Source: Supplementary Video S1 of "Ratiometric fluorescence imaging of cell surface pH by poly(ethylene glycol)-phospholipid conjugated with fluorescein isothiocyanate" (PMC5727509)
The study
The authors test whether FITC-PEG-lipid, a fluorescein-labelled polymer-lipid that inserts into the plasma membrane when added outside cells, can be used to image pH at the cell surface. The cells are cultured human gastric signet-ring-cell carcinoma KATO III cells.

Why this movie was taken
It is the time-lapse test of the probe. Labelled cells were imaged by confocal microscopy while a stage-top perfusion system changed the external buffer within the range pH 6.5 to 5.5; the pH of the perfused solution is printed in the frames. Single panel. Colours are not real fluorescence colours: each frame is a pseudocoloured ratio image (emission 500–550 nm excited at 488 nm divided by that excited at 458 nm), used as the pH readout. No colour key is visible in the first and last frames. One frame every 10 s, 39 frames, 6 min 20 s in total, played at 3 frames per second. No scale bar is visible in those frames, and the pixel size of this resized or cropped file is uncertain.

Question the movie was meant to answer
Does the ratio signal at the cell surface change when the external pH is changed, and if so how, how quickly, and where?

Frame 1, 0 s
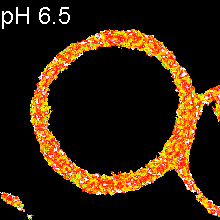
The KATO III cells carry FITC-PEG-lipid in their plasma membranes. The lipid tails insert into the outer leaflet, while the hydrophilic PEG chain should hold fluorescein just outside the bilayer, in contact with the perfused buffer. Fluorescein is known to lose a proton with a pKa near 6.4, and its dianion absorbs 488 nm light much more strongly than the protonated forms do, whereas 458 nm excitation is less pH-sensitive. The 488/458 ratio therefore reports local protonation largely independently of how much probe each patch of membrane holds. Lowering the buffer to pH 5.5 will test whether surface fluorescein follows external protons, or whether the membrane and its glycocalyx, or the cell's own acid export, delay or alter the response.

Now, at pH 6.5, the rounded cell shows a closed rim of valid ratio around an empty interior, so there is no sign of substantial probe uptake, although masking of dim pixels could hide a little. The rim is far thicker than a bilayer because of optical blur and perhaps surface folds. Its ratio varies from pixel to pixel, probably mostly from noise, without a clear regional gradient. The contact with the neighbouring cell reads like the free surface, so no distinct acidic pocket is evident there. This is the baseline.

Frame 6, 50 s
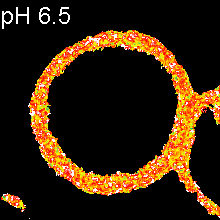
The cell surface holds a steady protonation state while the buffer stays at pH 6.5. The FITC-PEG-lipid ratio around the rim shows no sustained rise or fall over these 50 s. Fluorescein exchanges protons far faster than the 10 s sampling, so this flat baseline suggests that the fluorophore layer is at a steady state with the perfused solution. Any acid the cell exports is probably buffered or carried away too quickly to shift the ratio visibly.

High and low pixels reshuffle between frames without persisting at any patch of membrane, which strengthens the earlier reading that the speckle is mostly noise rather than stable pH microdomains. The contact with the neighbouring cell still matches the free surface. The interior stays empty, giving no sign that endocytosis is carrying appreciable probe inward, and the cell keeps its rounded shape. A later sustained change around the rim should therefore stand out from this baseline.

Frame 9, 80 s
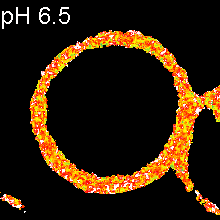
The cell surface stays in the same protonation state while the buffer remains at pH 6.5. The FITC-PEG-lipid ratio does not drift along the free membrane or at the contact with the neighbouring cell, so the steady baseline now extends to 80 s.

The neighbour's thin membrane seems to break at 60 s, reconnect at 70 s and break again at 80 s. Membrane is unlikely to sever and reseal this way. More likely, sparse probe there hovers at the masking threshold, perhaps as the membrane shifts slightly in focus. The cell's rim also looks a little narrower in places, but this is close to the frame-to-frame flicker and is not evidence of membrane loss. Slight bleaching or probe loss could dim the edges in the same way, and the ratio should largely cancel either effect. The interior remains empty, so there is still no sign of appreciable probe uptake.

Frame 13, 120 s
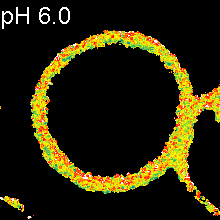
The surface fluorescein is taking up protons as the buffer changes from pH 6.5 to 6.0. The FITC-PEG-lipid ratio falls slightly and patchily at 90 s, when the label changes, then clearly around the whole rim by 100 s. It falls more slowly to 120 s, with about a quarter of the drop so far coming after 100 s, so protonation is slowing but a steady state is not shown. With a pKa near 6.4 [PMC10383544], the dianion fraction should drop from roughly 55% to 30%. Protonation itself is far faster than this, so solution exchange in the chamber probably sets the pace of tens of seconds.

The contact with the neighbour falls no later than the free surface, so protons or buffer reach the cleft without a resolvable delay. At 120 s the low ratio lies on the rim's inner side along one flank but its outer side on the opposite flank, which fits a slight shift between the two excitation images better than a pH gradient across the membrane. The cell stays round and its interior empty, so probe uptake does not explain the fall.

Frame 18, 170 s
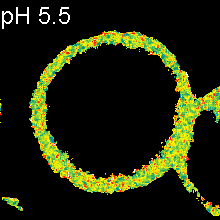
The surface fluorescein keeps taking up protons through the pH 6.0 hold and into the change to pH 5.5. The FITC-PEG-lipid ratio goes on falling from 120 to 160 s around the whole rim, through some flicker, and this tail supplies nearly a third of the total fall at pH 6.0. Slow washout of the older buffer could explain it; the movie cannot exclude a small contribution from the cell or probe.

The ratio drops modestly again at 170 s, the first frame labelled 5.5, but by no more than some steps of the preceding tail. The new buffer may therefore have barely reached the cell yet, and this frame alone does not mark the start of a second response. With a pKa near 6.4, the dianion fraction should eventually fall from about 30% to 11%.

The contact with the neighbour again falls with the free surface, showing no resolvable diffusion delay. An opposing inner and outer edge bias returns at 150 s, but along a different axis from the one at 120 s, and largely fades by 170 s. That supports image misalignment over a transmembrane gradient. The interior remains empty.

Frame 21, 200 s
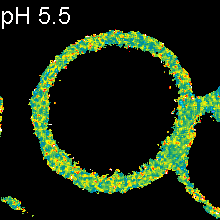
The surface fluorescein continues taking up protons as pH 5.5 buffer replaces pH 6.0. The FITC-PEG-lipid ratio falls most clearly between 170 and 180 s, then eases down more gradually to 200 s. This quick-then-slow course resembles the previous step and fits chamber washout better than slow probe chemistry, though it does not show that a plateau has been reached. As fewer dianions remain, each further pH drop should also shift the ratio less.

The contact with the neighbour falls at least as far as the free membrane, so the cleft still shows no resolvable lag. Its ratio is also more even by 200 s, probably because two labelled membranes supply more signal, which supports the noise reading of the speckle.

The neighbour's thin membrane is continuous again and the rim slightly wider at 200 s. Acid should dim fluorescein, so a small focus shift is likelier than added membrane. Isolated interior pixels look like threshold noise, not endocytic vesicles.

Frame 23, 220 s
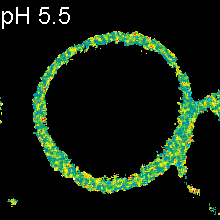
The surface fluorescein is approaching a new protonation balance at pH 5.5. The FITC-PEG-lipid ratio eases down a little further around the rim by 210 s, then changes little to 220 s. This slowing fits the last of the old buffer washing out, together with fluorescein's weaker response well below its pKa, but a plateau needs more frames to confirm.

The contact with the neighbour stays in the same low range as the free membrane, so the cleft shows no sign of retaining less acidic buffer. Its ratio remains slightly more even from pixel to pixel than that of the free rim, as expected if two labelled membranes supply more signal there.

The rim narrows over both intervals, and the neighbour's thin membrane breaks into fragments by 220 s. With so little ratio change, extra protonation alone is unlikely to explain this; a focus shift probably pushes dim membrane below the masking threshold, though bleaching or probe loss could contribute. The high-ratio pixels on the fragments are probably low-signal noise, not alkaline patches.

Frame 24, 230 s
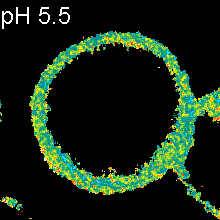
The surface fluorescein now seems close to its protonation balance at pH 5.5. The FITC-PEG-lipid ratio around the rim shows no clear net change from 220 to 230 s, extending the flattening seen since 210 s. Any remaining drift is within the flicker, and the membrane at the neighbour contact stays in the same low range as the free surface.

The rim widens again, and the neighbour's thin membrane reads as a nearly continuous strand. Bleached or lost probe would not return like this without fresh label, so a focus shift is now the better explanation for the narrowing at 220 s. The strand's ratio is mostly low, which supports treating the high pixels on its fragments as noise.

High ratios lie on the inner side of the upper rim but the outer side of the lower-left rim. This one-directional offset again fits misaligned excitation images, not a pH gradient across the membrane. The interior remains essentially empty, with no sign of appreciable probe uptake.

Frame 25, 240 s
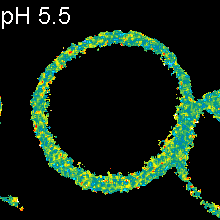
The surface fluorescein is still taking up a few protons at pH 5.5 rather than holding a strict plateau. The FITC-PEG-lipid ratio is lower again at 240 s. That single step is at the edge of the flicker, but the cumulative fall since 210 s appears around nearly the whole rim, so protonation has been creeping on. The last of the less acidic buffer probably clears slowly, and because fluorescein is less responsive this far below its pKa, a small ratio drift can represent a larger remaining fall in pH.

The membrane at the neighbour contact remains as low as the free surface, giving no sign that the cleft holds less acidic buffer. The one-directional edge bias seen at 230 s has gone, while just beyond the contact the rim's inner edge now reads higher than its outer edge, where the two matched 10 s before. A real pH difference across the membrane would be unlikely to come and go within 10 s under constant buffer, so shifting image alignment and noisy edges remain the better explanation. The cell stays round and its interior empty.

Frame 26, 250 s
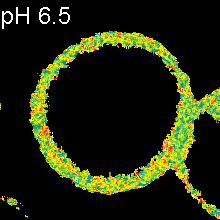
The surface fluorescein is now giving up protons as pH 6.5 buffer returns. The FITC-PEG-lipid ratio rises around the whole rim between 240 and 250 s, well beyond the recent flicker, and the neighbour's membrane rises too. This reversal argues that the earlier falls were mainly protonation: bleaching, probe loss or uptake into acidic compartments would not be undone by a buffer change. With a pKa near 6.4, the dianion fraction should climb from about 11% toward 55%. The first frame labelled 6.5 shows a much larger change than the first frames labelled 6.0 and 5.5 did, so the new buffer probably reached the cell earlier relative to its label. The recovery is still far from complete, as expected if acidic buffer remains in the chamber.

The membrane at the neighbour contact rises together with the free rim. Its middle looks slightly lower and more even, but by about as much as it did in the first minute and a half at constant pH 6.5. It therefore gives no evidence that acidic buffer clears more slowly from the cleft.

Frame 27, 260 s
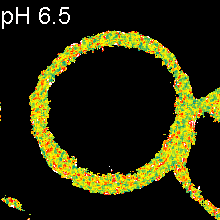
The surface fluorescein goes on giving up protons as pH 6.5 buffer replaces the acidic solution. The FITC-PEG-lipid ratio rises further around the whole rim between 250 and 260 s, by about half as much as in the previous 10 s. Chamber washout probably still sets the pace, but one smaller step does not show that the recovery is levelling off: the ratio is only about halfway back to its starting level, roughly where it stood late in the pH 6.0 hold.

The membrane at the neighbour contact rises too and matches the free rim. With no deficit left to clear, the cleft shows no sign of holding acid longer than the open surface.

The neighbour's thin membrane becomes thicker and more continuous. Deprotonated fluorescein is brighter under 488 nm excitation, which could lift dim membrane above the masking threshold, although a focus shift could do the same. The interior remains essentially empty.

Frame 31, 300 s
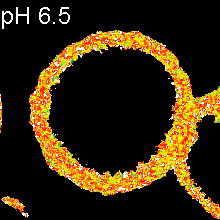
The surface fluorescein releases most of its remaining extra protons early in this interval, as pH 6.5 buffer replaces the acid. The FITC-PEG-lipid ratio rises strongly around the whole rim from 260 to 270 s and again, less, by 280 s. It then creeps up slowly but consistently around most of the rim to 300 s, when it is still a little below its starting level. Early recovery starts well below the pKa, where fluorescein responds weakly, so the ratio can keep climbing fast once washout brings the pH nearer 6.4. The slow creep probably reflects the last acidic buffer leaving the chamber.

The membrane at the neighbour contact recovers in step with the free rim; its slightly lower reading is no larger than at the start of the movie, so there is no clearance lag in the cleft. The interior stays empty after a full acid cycle, giving no sign of appreciable probe uptake.

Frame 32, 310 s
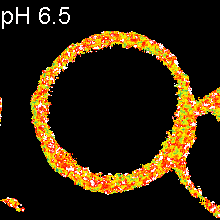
The surface fluorescein is close to, but not yet at, its new protonation balance at pH 6.5. The FITC-PEG-lipid ratio gains at most a trace over this 10 s, within the flicker, but the cumulative rise since 280 s involves most of the rim and points to a slow final loss of protons as the last acid washes out.

The middle of the neighbour contact reads lower than much of the free rim. Similar single-frame dips occurred before any acid was added, so this is more likely flicker than acid held in the cleft.

High ratios now favour the neighbour-facing side of the contact but the inner side of the opposite flank. This common direction again points to misaligned excitation images, not a pH gradient across the membrane. The rim and the neighbour's thin membrane narrow without a fall in ratio, probably from a small focus shift, and the interior stays empty.

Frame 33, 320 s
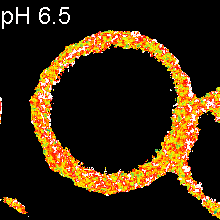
The surface fluorescein gives up a little more of its extra protons at pH 6.5. The FITC-PEG-lipid ratio rises slightly again, and since 280 s it has now increased in every sector of the rim, returning close to its starting level. The stretch after 280 s was therefore a slow tail of recovery rather than a plateau. With pH 6.5 close to fluorescein's pKa, where the ratio is most responsive, even a small leftover amount of acid buffer would show in this way.

The middle of the neighbour contact is again nearer the free rim, so its lower reading at 310 s did not mark lasting acid in the cleft. High ratios still favour the neighbour-facing side of the contact and the inner side of the opposite flank, as image misalignment would produce.

The rim and the neighbour's thin membrane widen again, so bleaching or probe loss does not explain the narrowing at 310 s; a focus shift remains likelier. The interior stays empty.

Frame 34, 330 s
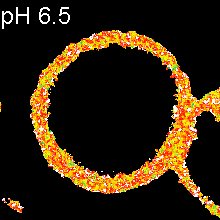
The surface fluorescein now holds steady at pH 6.5, close to its starting protonation. The FITC-PEG-lipid ratio shows no net change around the rim from 320 to 330 s, which suggests that the slow recovery tail is ending, although 10 s is too short to prove a plateau. Any acid the cell exports does not build up enough in the fluorophore layer to lower the ratio visibly.

The inner-side bias on the flank opposite the neighbour has gone, and high ratios now dot both edges of the contact. A standing pH gradient across the membrane should not fade this quickly in constant buffer, so variable image alignment and noisy dim edges remain the better explanation. The lower part of the contact reads slightly lower and more even than its edges, but within the range already seen to come and go, so it is not evidence of trapped acid.

The rim and the neighbour's thin membrane narrow slightly without a ratio shift, again probably from focus. The interior remains empty.

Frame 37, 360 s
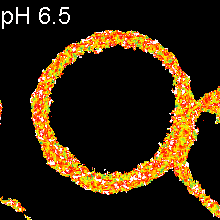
The surface fluorescein remains at its protonation balance at pH 6.5. The FITC-PEG-lipid ratio around the rim looks a trace higher at 350 s and slips back by 360 s, which is no more than flicker, so a plateau now spans about 320 to 360 s. It lies within a few per cent of the starting level, measured against the full fall to pH 5.5. Chamber washout is therefore probably complete, and the cell's own acid export still causes no visible drift.

A cluster of very high ratios appears where the lower end of the contact meets the free membrane at 350 s and is gone 10 s later. An alkaline pocket is unlikely in constant buffer, so noise or a brief mismatch between the excitation images is likelier. The contact otherwise reads like the free rim, giving no support to a lasting lag in the cleft.

By 360 s more of a neighbouring cell's faint membrane passes the mask and the rim is slightly wider, without a rise in ratio. This fits a focus shift better than membrane growth. The interior stays empty, with no sign of appreciable probe uptake.

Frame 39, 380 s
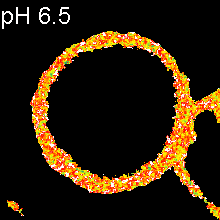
The surface fluorescein ends the movie at its protonation balance at pH 6.5. The FITC-PEG-lipid ratio shows no net change around the rim beyond flicker, extending the plateau to about 320-380 s. The neighbour contact stays in the same range as the free membrane, with no lasting acid pocket in the cleft.

The rim thins by 380 s, the neighbour's strand narrows almost to a break, and less of the faint nearby membranes passes the mask. The ratio holds steady through this loss of signal, as expected of a readout largely independent of probe amount. A focus shift remains the likeliest cause of the thinning. The ratio is also noisier from pixel to pixel than at the start, by about a fifth at nearly the same average. Dimmer probe, from bleaching or gradual loss, is a possible reason; other PEG-lipids are known to leave living cell surfaces over hours [PMC5101893].

Across the acid cycle, surface protonation followed the buffer down and back up around the whole rim, within tens of seconds plus slower tails, probably paced by chamber washout. The interior stays empty, so the probe still appears confined to the cell surface.

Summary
FITC-PEG-lipid anchors in the outer leaflet of KATO III cells and holds fluorescein in the perfused buffer. Protonation removes the dianion that absorbs 488 nm light best, so the 488/458 ratio reports surface protons largely independently of probe amount. The surface held a steady high ratio at pH 6.5 from 0 to 80 s. It took up protons as the buffer changed to pH 6.0 at 90 s: about half the fall came by 100 s, and the ratio was still falling at 160 s. It fell further after the change to pH 5.5 at 170 s, mostly by 210 s, then crept down to 240 s. When pH 6.5 buffer returned at 250 s, the fluorescein released protons; the ratio recovered by more than four-fifths by 280 s, crept up to 320 s and held to 380 s, within a few per cent of its start. Proton exchange is known to be far faster than these changes, so chamber washout probably set their pace. The cell stayed round, with an essentially empty interior.

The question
Yes. The surface ratio falls with external acidification and recovers when pH 6.5 returns. Frames at 0, 160, 240 and 320 s show this, and 380 s shows the recovery is sustained. Reversibility argues against bleaching, probe loss or uptake as the main cause. Most of each change takes roughly 20-40 s after the label, with tails of tens of seconds more; neither acid step clearly reaches a plateau. The changes involve the whole rim, the neighbour contact and nearby membranes together. The movie answers direction and location clearly, but speed only partly: sampling and solution exchange hide the probe's own kinetics. Without a ratio key or calibration, and with essentially one complete cell, it cannot establish absolute pH accuracy.

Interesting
The neighbour contact follows the buffer in both directions without a resolvable lag or acid pocket (90-310 s), so the cleft may be open to protons and buffer. Confidence is moderate, because blur merges the membranes and free-surface signal could contribute. Faster imaging in weakly buffered medium, with a dextran tracer, would test access.

The probe shows no appreciable internalization through the acid cycle. Related PEG-lipids are reported mostly not to be endocytosed, but to leave living cell surfaces over hours [PMC5101893]. I am moderately sure over six minutes, but masking and acid quenching could hide dim vesicles. Unmasked images, longer chases and a pH-insensitive PEG-lipid at 37 °C and 4 °C would test this.

At the end of the pH 6.0 hold the ratio sits about 43% of the way up from its lowest pH 5.5 value to its starting level, near the 39% expected for fluorescein with a pKa of 6.4. The membrane may therefore shift the probe's pKa only modestly. Confidence is low, since neither acid hold had settled and the display scale is assumed linear. Longer holds, with membrane-bound and free FITC-PEG calibrated side by side at different salt concentrations, would test it.

